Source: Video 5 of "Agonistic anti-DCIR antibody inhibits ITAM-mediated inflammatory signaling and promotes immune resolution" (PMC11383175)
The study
The authors made antibodies against human DCIR, an inhibitory receptor on monocytes, macrophages, dendritic cells and neutrophils, and tested them in human cells and in knock-in mice carrying human DCIR (huDCIR-KI), including mice given dextran sodium sulfate (DSS) to induce colitis.

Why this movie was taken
It belongs to a set of four: no DSS, DSS + isotype control, DSS + agonistic antibody 9D9, DSS + non-agonistic antibody 3F7. This one is DSS + 9D9. A huDCIR-KI mouse drank 3% DSS for 7 days and received antibody (10 mg/kg, i.p.) on days 0 and 3. On day 7 the distal colon was filmed in the living, anaesthetised mouse by confocal laser endoscopy (Cellvizio). Green: acriflavine, applied intrarectally, labels colon crypts. Red: NE680, injected i.v. four hours earlier, a neutrophil elastase probe used to mark neutrophils. Single two-colour view; scale bar 20 µm. Frame interval is not stated; the field may shift as the distal colon is surveyed.

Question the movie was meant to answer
What do crypt integrity and neutrophil signal look like in the colon of a DSS-fed mouse given 9D9?

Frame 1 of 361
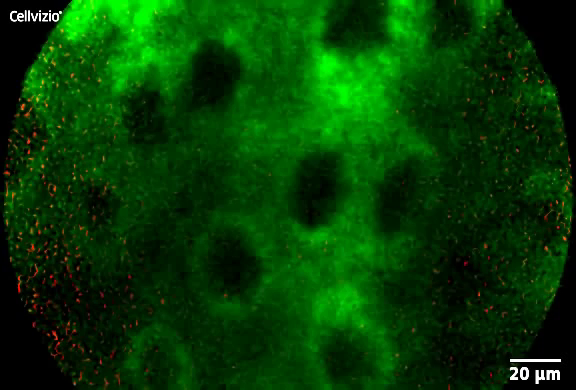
The mouse colon is lined by a single layer of epithelium folded into crypts, whose stem cells at the base replace the absorptive and goblet cells that carry the mucus barrier. DSS is known to injure this epithelium, letting bacteria reach the lamina propria and drawing in neutrophils, whose elastase can damage tissue further. DCIR carries an inhibitory motif that restrains myeloid cells, so the agonist 9D9 tests whether engaging it limits that influx and spares the crypts.

On day 7 of DSS, this mucosa still keeps recognisable crypts: several round to oval openings, about 20-25 µm across, stay dark because acriflavine stains the surrounding cells rather than the lumen. A few, toward the lower edge, retain a brighter epithelial collar. Spacing is uneven and many borders are blurred, with patchy staining between crypts, which could reflect mild injury, uneven dye uptake or a tilted optical plane.

NE680 reports neutrophil elastase, but here its signal is only fine flecks near the field margins, far smaller than a roughly 10 µm neutrophil and possibly detector noise where the tissue signal is weak. No clear neutrophil cluster occupies the central mucosa. One frame cannot attribute this to 9D9; the companion movies must do that.

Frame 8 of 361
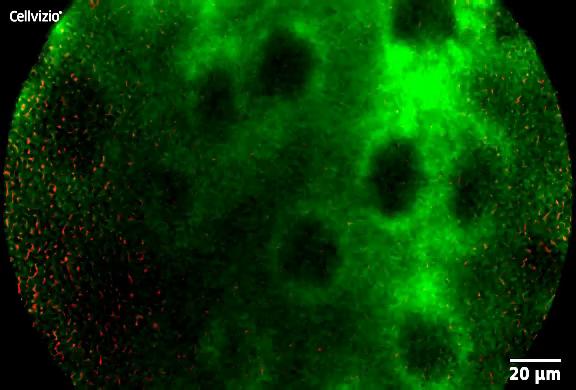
The crypt epithelium is moving as one connected sheet. The crypt openings shift together by about 30 µm and keep their shapes and spacing, which fits probe drift, breathing or peristalsis rather than any remodelling by the cells. Around the two neighbouring crypts near the centre, the mucosa stays continuous, with no new gap or lost opening, so the epithelium in this patch still holds together on day 7 of DSS.

Acriflavine brightens between the crypts on one flank while the opposite flank dims, and the collar of one lower crypt fades almost completely. Such a lopsided change in a moving field probably means the mucosa is tilting through the optical plane, not that cells are taking up dye or being shed.

The NE680 flecks do not travel with the crypts. They stay along the field margins and in weakly stained areas, which strengthens the noise reading; no neutrophil-sized signal has come into view.

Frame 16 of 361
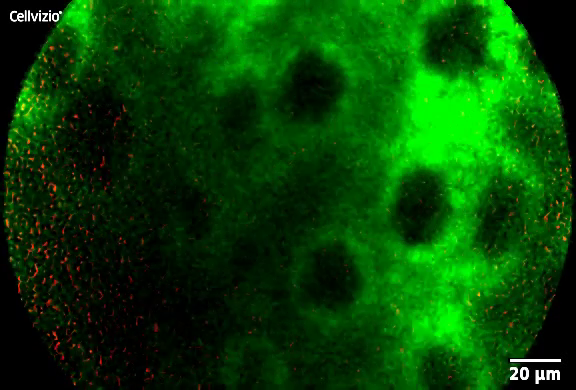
The crypt sheet is again carried along as a unit, about 13 µm in all, while its architecture holds. It does not travel steadily: it advances and pauses, slips back about 7 µm, then advances again. Upper and lower crypts reverse together, as expected from breathing, gut contraction or probe movement pushing on elastic tissue. The paired crypts and their neighbours keep nearly the same shape and spacing, and the crypt above them comes more fully into view, with a clear oval opening. No crypt opens, fuses or disappears.

The strongly acriflavine-stained mucosa between two crypts travels with them, so this staining belongs to the tissue. It brightens and broadens almost at once early in the interval, too abruptly for progressive dye entry, so the surface probably moved closer to focus. Denser uptake by injured cells could still explain why this patch is brighter than its surroundings.

Many NE680 flecks at the margin keep their positions while the crypts slide past, pointing to fixed fibre-bundle noise rather than neutrophils embedded in mucosa. Still, weak elastase signal or deeper neutrophils could be missed.

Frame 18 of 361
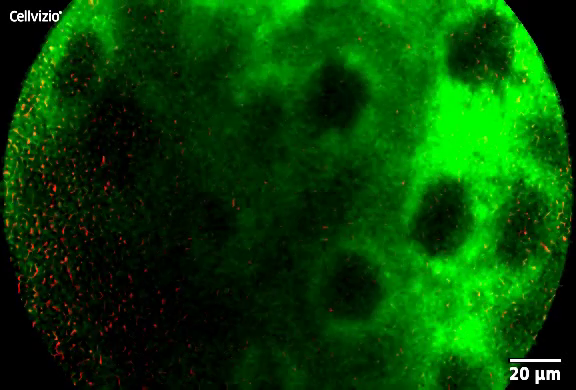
The colon mucosa keeps sliding as one elastic sheet, about 9-10 µm over two frames, and the crypts do not visibly remodel. Widely separated openings move by similar amounts in the same direction and keep their shapes and spacing, as expected if gut or probe movement carries a connected epithelium. The slide brings another crypt at the far flank into fuller view, with a partial acriflavine-stained rim, so crypt organisation extends beyond the group around the pair.

The heavily stained mucosa between crypts moves with its neighbours and keeps its outline, so this is a local difference in the tissue or its depth. Its signal is near saturation, which hides individual cells; thicker surface epithelium in focus or greater dye uptake by damaged cells would look alike here.

NE680 flecks still change independently of the tissue and none reaches neutrophil size, so this patch gives no convincing evidence of infiltration.

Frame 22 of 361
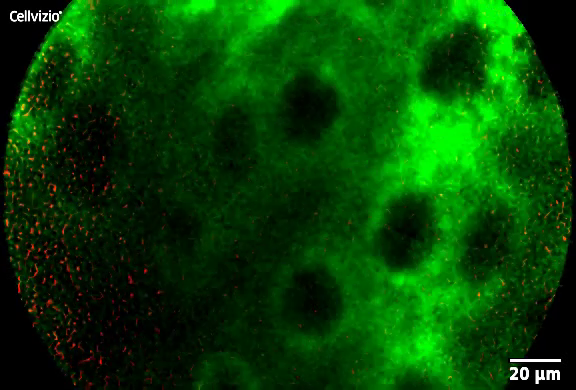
The mucosa on the weakly stained side also keeps crypt organisation. Two faint openings beside the central crypts sharpen into dark ovals, and a crypt at the lower edge shows more of its acriflavine-stained rim. They sit in the same sheet and move with it, so they were probably just out of focus before, not newly formed; crypt renewal takes days.

The sheet now reverses: after a pause it slides back about 11-16 µm, mostly in the last two steps, with the lower crypts travelling slightly farther than the upper ones. A to-and-fro path suits breathing, gut contraction or a shifting probe better than a steady survey. The unequal travel suggests mild stretching or rotation, though scanning during motion can distort similarly.

The heavily stained mucosa between crypts abruptly shrinks and loses saturation in the final step, as its surroundings soften. A change of depth or contact fits better than cell loss, since no gap opens.

NE680 flecks hold their positions at the margin, and the crypt there slides over them. They therefore do not show neutrophils in its lumen.

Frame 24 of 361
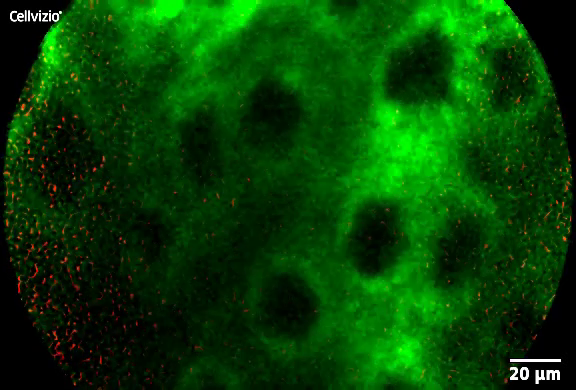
The epithelium keeps its crypt organisation out to the edge of the field. As the sheet slides another 10-15 µm, a crypt beyond the heavily stained mucosa comes into view almost whole, its dark lumen partly rimmed by acriflavine-stained cells. The upper crypts now travel farther than the lower ones, the reverse of the last interval, so the shear or rotation is probably a passing elastic response to gut or probe movement, or scan distortion, not lasting deformation.

The stained mucosa between crypts keeps dimming over both steps. As saturation lifts, it shows continuous, mottled tissue with no gap. This favours a shift in depth or contact over cell loss, though individual cells remain unresolved and small erosions could be missed.

Neutrophils in crypt lumens would suggest crypt abscesses, which are known in colitis. NE680 flecks overlie both the new crypt and one at the opposite margin, but similar flecks lie outside them and none forms a cell-sized body, so luminal neutrophils are not established.

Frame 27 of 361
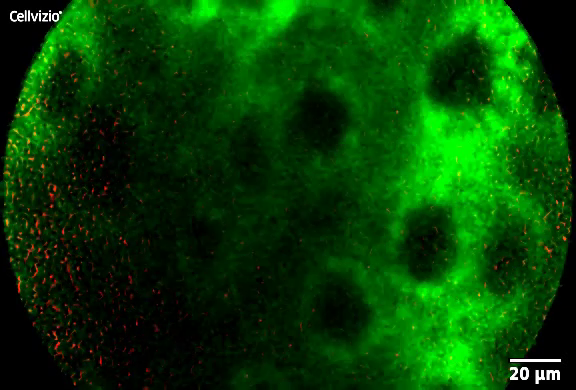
The crypt epithelium turns round and slides back the other way as one attached sheet, about 16-21 µm at a fairly steady pace, retracing its last excursion. The partly rimmed crypt seen earlier at the far flank therefore returns at the margin. The lower crypts again travel farther than the upper ones, mostly in the first step, after which they move nearly together. Repeated reversals with changing shear support a passing elastic response to gut or probe movement, or scan distortion, over lasting deformation.

The heavily stained mucosa between crypts re-brightens to near saturation with the same outline, while the crypts on the opposite flank fade. Cells that had been shed could not return within a few frames, so the earlier dimming was not erosion; the tissue is probably rocking through the optical plane or changing contact with the probe. Why this patch takes more acriflavine remains open.

One of the paired crypts picks up more NE680 flecks as it nears the margin, where flecks were already dense. This points to marginal noise rather than neutrophils entering its lumen.

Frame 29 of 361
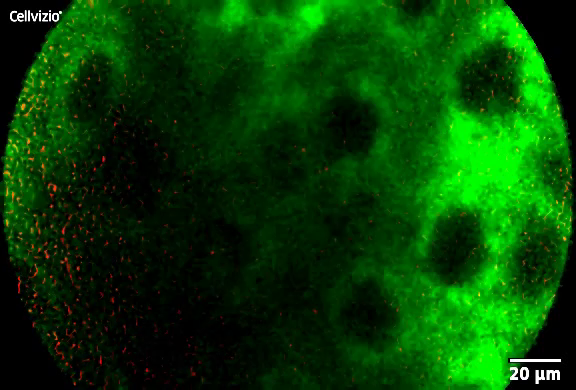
The epithelium continues to slide as one connected sheet, about 10-13 µm in two nearly equal steps. Upper and lower crypts now travel almost together, so the earlier shear has largely relaxed, as expected of elastic tissue or a scan artefact. The crypt that entered at the trailing margin comes more fully into view as a dark oval beneath a partial acriflavine-stained arc, extending recognisable crypt organisation to that side.

The heavily stained mucosa between crypts broadens in its near-saturated area, while the faint interior crypts blur further. The neighbouring lumens stay open and separate, so this probably reflects focus or probe contact rather than swelling or new dye uptake. The faded crypts cannot be scored as lost.

NE680 flecks thin out in the trailing crypt as it moves inward, but increase in an upper crypt approaching the opposite margin. A lumen's apparent signal therefore depends on where it lies in the field, which argues against luminal neutrophils.

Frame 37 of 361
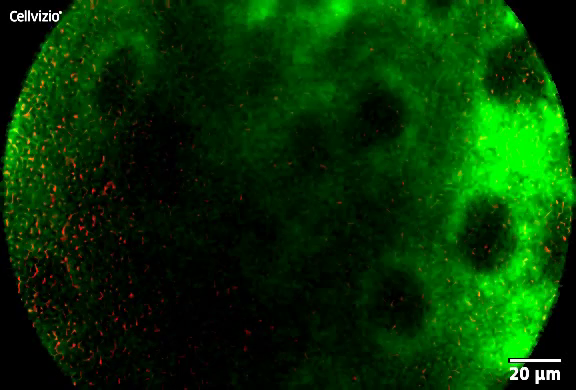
The crypt sheet slows and briefly reverses again. It moves on for about three frames, slips back roughly 6 µm, then resumes, for a net shift of about 10-13 µm over eight frames, after covering a similar distance in the previous two. Widely separated crypts reverse together, so this is bulk movement of attached mucosa. Repeated oscillation on top of a slow drift would suit breathing or gut contraction, but probe movement remains possible.

One of the faint crypts beside the upper central crypt becomes recognisable again as a dark oval, so its earlier blurring was loss of visibility, not loss of the crypt. A lower crypt's acriflavine-stained collar sharpens during the reversal and then fades, while the heavily stained mucosa keeps its form, consistent with small focus changes.

Most NE680 flecks stay tied to the field, and no neutrophil-sized body appears. In the weakly stained mucosa near the trailing margin, however, a loose group of flecks rises slightly above that background and broadly shifts with the tissue. Weak elastase activity there is possible, but the excess is too close to the noise to claim infiltration.

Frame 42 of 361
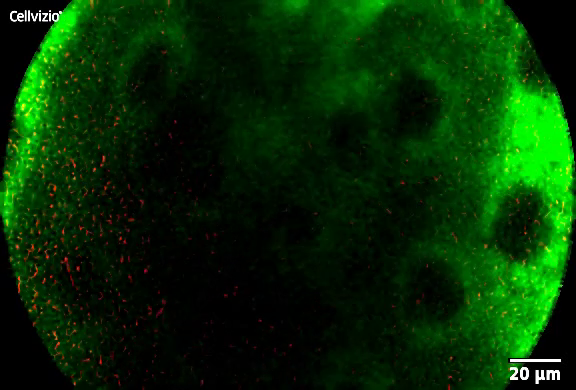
The colon epithelium resumes its slide without reversing, about 13-15 µm over five frames, faster in the last two. Crypts on both flanks cover nearly the same distance, so the sheet shows little shear. The pause seen earlier was therefore temporary, and gut or probe movement is still carrying attached tissue. One faint interior crypt stays recognisable as it travels, and the lower crypt keeps its dark lumen and partial acriflavine-stained rim.

A second strongly stained stretch of mucosa enters at the trailing margin and widens inward as the first patch and its neighbouring crypts slide toward or past the opposite edge. Heavy acriflavine labelling is thus not unique to one patch. It could mark surface epithelium lying closer to focus or several sites of greater dye uptake, and injury cannot be inferred from it alone.

Several NE680 flecks near the trailing margin hold their places while the mucosa passes, and the crypt nearing the opposite margin gains flecks in its lumen. Neither pattern identifies neutrophils moving with the tissue.

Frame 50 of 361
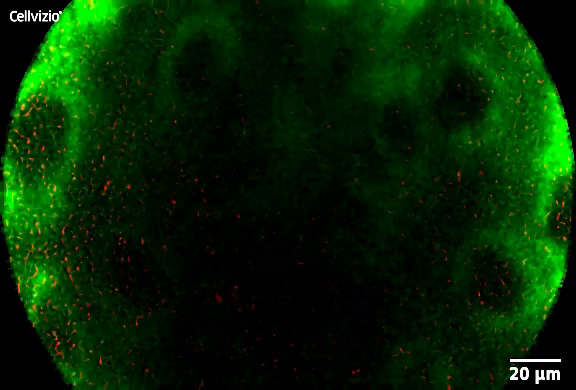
The mucosa carries another organised crypt into view. An opening about 20-25 µm across emerges almost whole at the trailing margin, partly edged by strongly acriflavine-stained tissue. The second bright stretch therefore borders a crypt, as the first does. Heavy labelling can coexist with preserved crypt openings, perhaps as surface epithelium near focus, though mild injury to those cells is not excluded.

The sheet moves about 18-23 µm overall, unevenly: it advances, stalls for a few frames while the upper crypts slip back some 3-5 µm and the lower ones roughly hold, then jumps about 10 µm in the last step. This stick-and-slip suggests friction against the probe, or gut contraction loading elastic tissue. Neighbouring crypts remain separate throughout.

NE680 flecks fill the new crypt's lumen, and they multiply in the departing crypt as it nears the opposite edge. That again follows position in the field, and no cell-sized body shows neutrophils in either lumen.

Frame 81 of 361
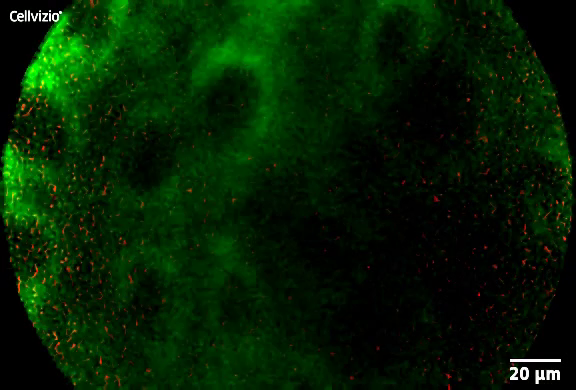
The mucosa now brings a more closely grouped set of crypts into view, so epithelial organisation extends well beyond the first patch. The crypt last seen at the trailing margin travels inward with an open lumen and a partial acriflavine-stained collar. Another follows about 40 µm behind, then part of a third, with fainter openings below. Continuous tissue separates them and no crypt fuses or collapses.

The sheet moves roughly 75-80 µm: it surges early, slips back about 8 µm, then advances steadily and fastest at the end. The upper crypt covers nearly the same distance, so this remains bulk motion.

A weakly stained stretch slides toward the opposite flank. Few crypts are recognisable there; depth or poor dye contact probably explains it, but local crypt loss cannot be excluded.

The second crypt shows NE680 streaks in its lumen near the margin, yet loses most of them further inward. With no persistent cell-sized signal, neutrophils there remain unproven.

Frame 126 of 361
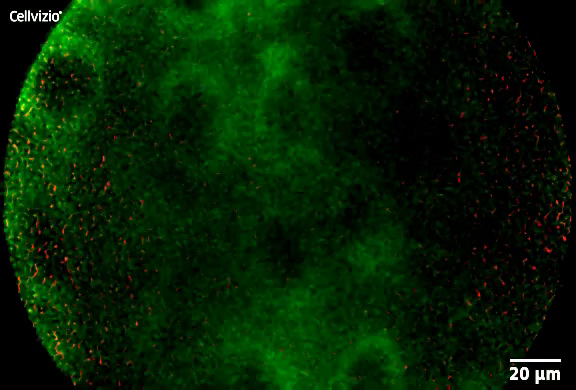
The attached mucosa changes course. It first carries the crypts inward by about 25 µm, then slides roughly at right angles to that for another 50-55 µm, slowing briefly at the turn. The collared crypt and the upper crypt of the flank pair leave the field. The crypt still on that flank is the pair's lower member, its lumen open throughout. Pair spacing stays near 50 µm while both are visible, so this is a transported sheet, probably pushed by probe survey or gut contraction, not remodelling.

Fainter ovals persist between the flanks and a new crypt with an acriflavine-stained collar enters at the lower edge, extending the organised epithelium. The opposite flank stays dim even as different mucosa passes through it, which favours poor contact or depth over one crypt-poor patch, though local loss remains possible.

Beside the upper crypt of the pair, NE680 signal at the extreme margin rises to more than twice its usual level there, then fades. It strengthens as the sheet moves inward, drops when the sheet slips back a few micrometres, and recovers as it advances again, so tissue just outside the field probably carries it. The mesh-like texture comes from the fibre bundle, but elastase from a neutrophil collection is a plausible source; the body is never seen whole.

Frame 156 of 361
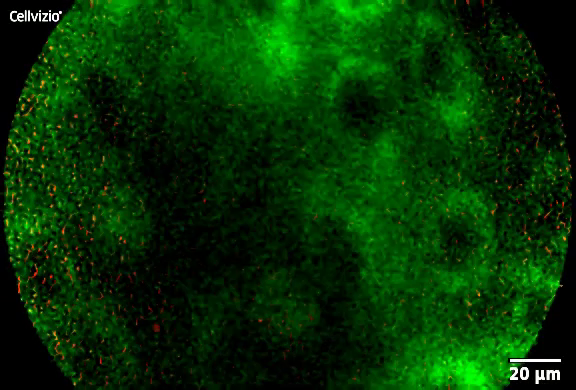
The mucosa slides another 60 µm or so as one sheet, fast at first, then slowly, then turning sideways at the end. A faint oval seen earlier near the centre becomes a clearly open crypt with a partial acriflavine-stained arc, and the collared lower crypt crosses with its lumen open. The previously dim flank now shows several separate crypts, so poor dye contact or depth on that side cannot have been constant.

A weakly stained zone, over 50 µm across, enters beside these crypts, and its border moves with them. This darkness therefore belongs to the tissue: probably a fold or deeper-lying surface, though local epithelial loss remains possible.

Within that zone, a round, crypt-sized, faintly stained patch carries NE680 flecks as it travels. Individual flecks rearrange, but as a group they stay on the patch and exceed both its surroundings and what those field positions normally show, thinning somewhat by the end. This is weak tissue-linked signal, so elastase in a crypt is plausible; luminal debris could look similar and no single neutrophil is resolved. A compact spot nearby, about 3 µm, appears only at the end and is smaller than a neutrophil.

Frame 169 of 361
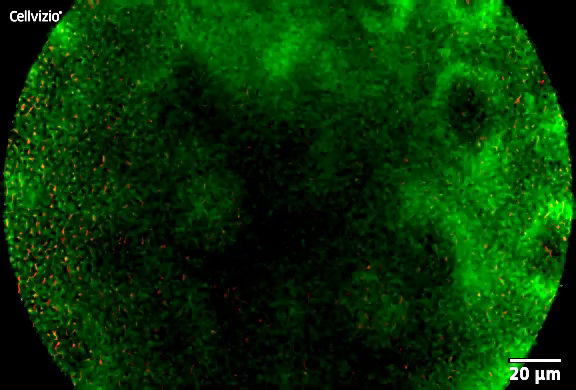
The mucosa carries the weakly stained zone and neighbouring crypts sideways by about 33-41 µm, with the upper crypt moving farthest. Most travel comes early; the sheet then slows, slips back about 3-4 µm and surges about 10 µm at the end, again suggesting elastic tissue catching and releasing under probe or gut movement. Both well-defined crypts stay open and separate.

The weak zone now shows two crypt-sized, faintly stained rounded patches, about 80 µm apart, moving broadly with it. They may be crypts cut at another depth, with stained epithelium surrounded by poorly stained lamina propria. Isolated surviving epithelium after local injury could look similar, so preserved crypts cannot be assumed here.

The compact NE680 spot vanishes within two frames, giving no persistent neutrophil candidate. The travelling patch still carries a sparse excess of flecks as it crosses a part of the field where flecks are otherwise rare, so its signal is weaker than before but remains linked to the tissue. By contrast, flecks that increase in the rimmed crypt near the margin follow field position, as in earlier crypts.

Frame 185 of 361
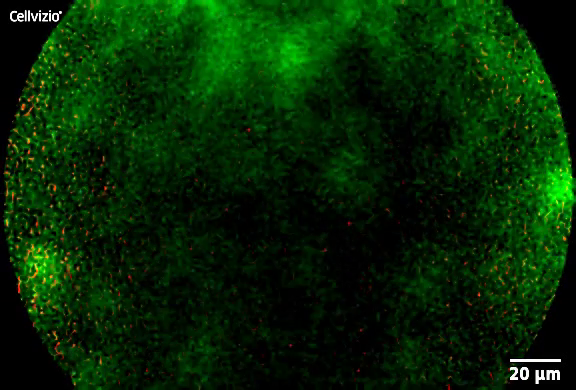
The mucosa slides another 50-55 µm sideways, carrying the well-defined crypts out of the field, so their disappearance is transport rather than loss. Movement is fastest early, slows, slips back about 6 µm, then resumes. The stained border on the leading flank and a new acriflavine-rich patch at the trailing margin reverse together, as expected of one attached sheet under gut or probe movement.

The weakly stained zone now fills much of the view, with no clearly open, rimmed crypt inside it. Its two rounded patches stay about 70-80 µm apart as they travel, so they are real tissue structures. Obliquely or deeply cut crypts remain plausible, but injured mucosa with surviving epithelial islands is also possible, so crypt integrity cannot be scored here.

The new acriflavine-rich patch also carries NE680 signal. Flecks already lined that margin, but the signal on the patch is well above the usual level there, too high to follow from acriflavine brightness alone, and shifts with the patch. Local elastase activity is therefore plausible, in a crypt or in exudate on the surface. Compact spots in the zone's interior fail to follow the tissue, and no individual neutrophil is resolved.

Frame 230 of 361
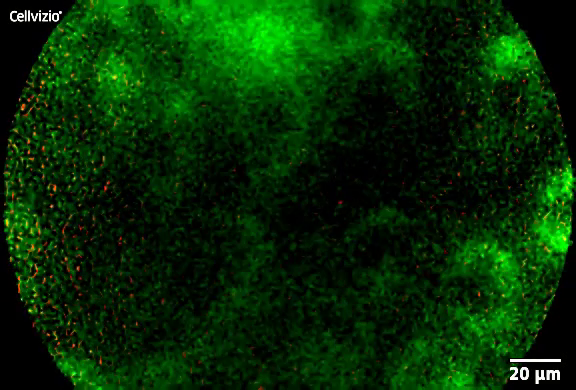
The mucosa changes course, sliding about 75-85 µm mostly at right angles to its last drift, slowing before a final surge. It brings open crypts back into view beside the weakly stained zone. Two crypts enter at the lower flank, one shown nearly whole with a dark lumen in an acriflavine-stained collar about 25 µm across; a fainter arc inward may outline a third. Near the bright tissue above, another dark opening sharpens, then leaves. Crypts therefore persist around the zone, so any local damage is patchy.

Within the zone, rounded patches keep moving with the tissue but show no clear lumen. Crypts cut obliquely or at another depth remain plausible, as do surviving epithelial islands, so integrity there is still unscored.

The acriflavine-rich patch keeps its NE680 signal as it leaves the margin. The signal roughly halves on the way in, as expected from the dimmer background further inside the field, but stays above its surroundings for the whole journey. Fixed noise cannot travel like this, so the patch probably holds elastase activity, or autofluorescent debris. One spot now inside the collared crypt occupied the same field position before that crypt arrived, so it is not evidence of a luminal neutrophil.

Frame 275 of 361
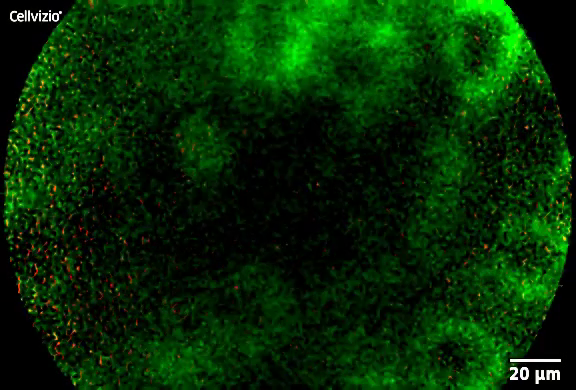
The mucosa brings better-defined crypts into view around the weakly stained zone. It slides about 25-30 µm along its previous course, nearly stalls, then turns and travels sideways 75-90 µm, fastest at the end. The upper crypts outrun the lower ones, again suggesting elastic shear or scan distortion.

Beneath the strongly stained upper mucosa, an opening resolves into a crypt with an almost complete acriflavine-stained epithelial collar, which it keeps while travelling. A fainter lower crypt also becomes a dark lumen within a ring. Both were probably brought closer to focus, since crypts cannot form this quickly. The earlier collared crypt is carried out of the field, not lost.

The dark interior remains unscored: one arc moved with the tissue but never completed a ring, and the entering rounded patch shows no clear lumen.

NE680 signal is now tied to two patches. The acriflavine-rich patch carries its signal up to the field edge, and the entering rounded patch brings in sparse flecks that move with it and weaken inward, so elastase activity in or on these structures is plausible. A compact spot that recurs at one field position while the mucosa moves beneath it is not a tissue-resident neutrophil, and the flecks in the upper crypt's lumen near the margin fit position-dependent noise.

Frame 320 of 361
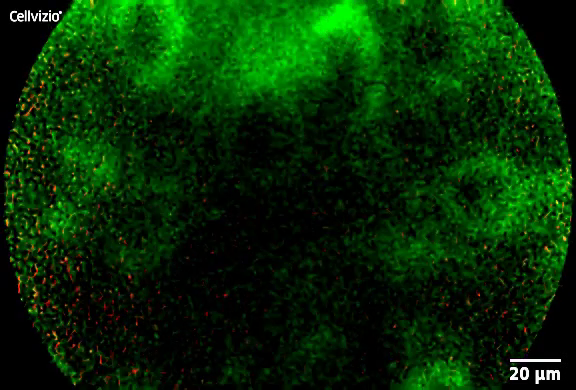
The mucosa brings a crypt out of tissue that could not be scored before. A faint, mottled patch beside the weakly stained zone travels with the sheet, then shows a dark lumen, and ends with a broad, partial acriflavine-stained collar. A crypt cannot form this fast, so it was probably deeper or tilted. This favours the out-of-focus reading for at least part of the zone; its dark core still shows no crypts, and local epithelial loss remains possible there.

The sheet slides about 85-95 µm overall: sideways, almost stalling, then abruptly at a steep angle, then mainly sideways again, with fast travel late. Both earlier collared crypts are carried out at the leading flank, while another opening with a bright acriflavine-stained arc enters behind.

A patch rich in both acriflavine and NE680 appears briefly at the upper trailing margin around the stall, then rides out over the field edge as the sheet turns. Moving with the tissue, it is not fixed noise; a neutrophil collection or elastase-containing exudate is plausible, though only part of it is seen. Elsewhere flecks stay densest at the same margins, one elongated fleck keeps its field position as tissue passes, and the emerging lumen holds only scattered specks, so this crypt shows no infiltration.

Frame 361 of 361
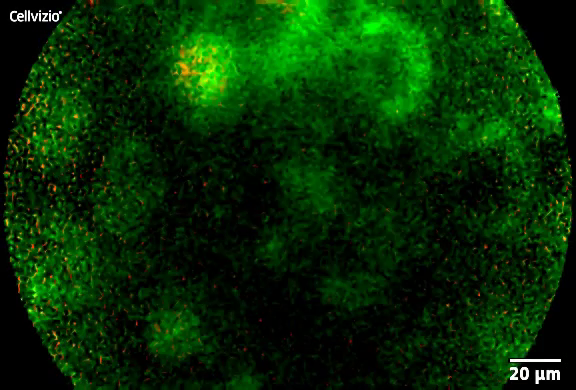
The colon mucosa brings in its brightest tissue-linked NE680 signal. A rounded, crypt-sized body enters and travels over 50 µm inward with its neighbours. Its NE680-rich core is about 20 µm across, inside an acriflavine-stained outline of about 24-30 µm. It is too large for one neutrophil. NE680 is a quenched substrate that lights up when elastase cleaves it (PMC3175392), so the signal marks enzyme activity rather than cell outlines; a neutrophil cluster or elastase-containing exudate filling a crypt is plausible. Dye bleed-through is unlikely, because equally bright acriflavine-stained mucosa lacked NE680, but autofluorescent debris remains possible. Both signals weaken near the end, fitting a focus or field-position effect.

In the last ten frames a second NE680-rich body edges in beside the upper crypt, moving with the tissue but only partly visible. Two fainter patches near the trailing margin also carry flecks as they move, so NE680 activity occurs at several sites here.

The sheet moves about 80-95 µm: fast early, stalling with a slight backslip, then advancing again. The upper crypt keeps its open lumen and acriflavine-stained arc. The weak zone still shows rounded patches without clear lumens, so local damage remains unresolved.

In this 9D9-treated mouse, many crypts persist and NE680 signal is focal; one animal cannot attribute either to the antibody.

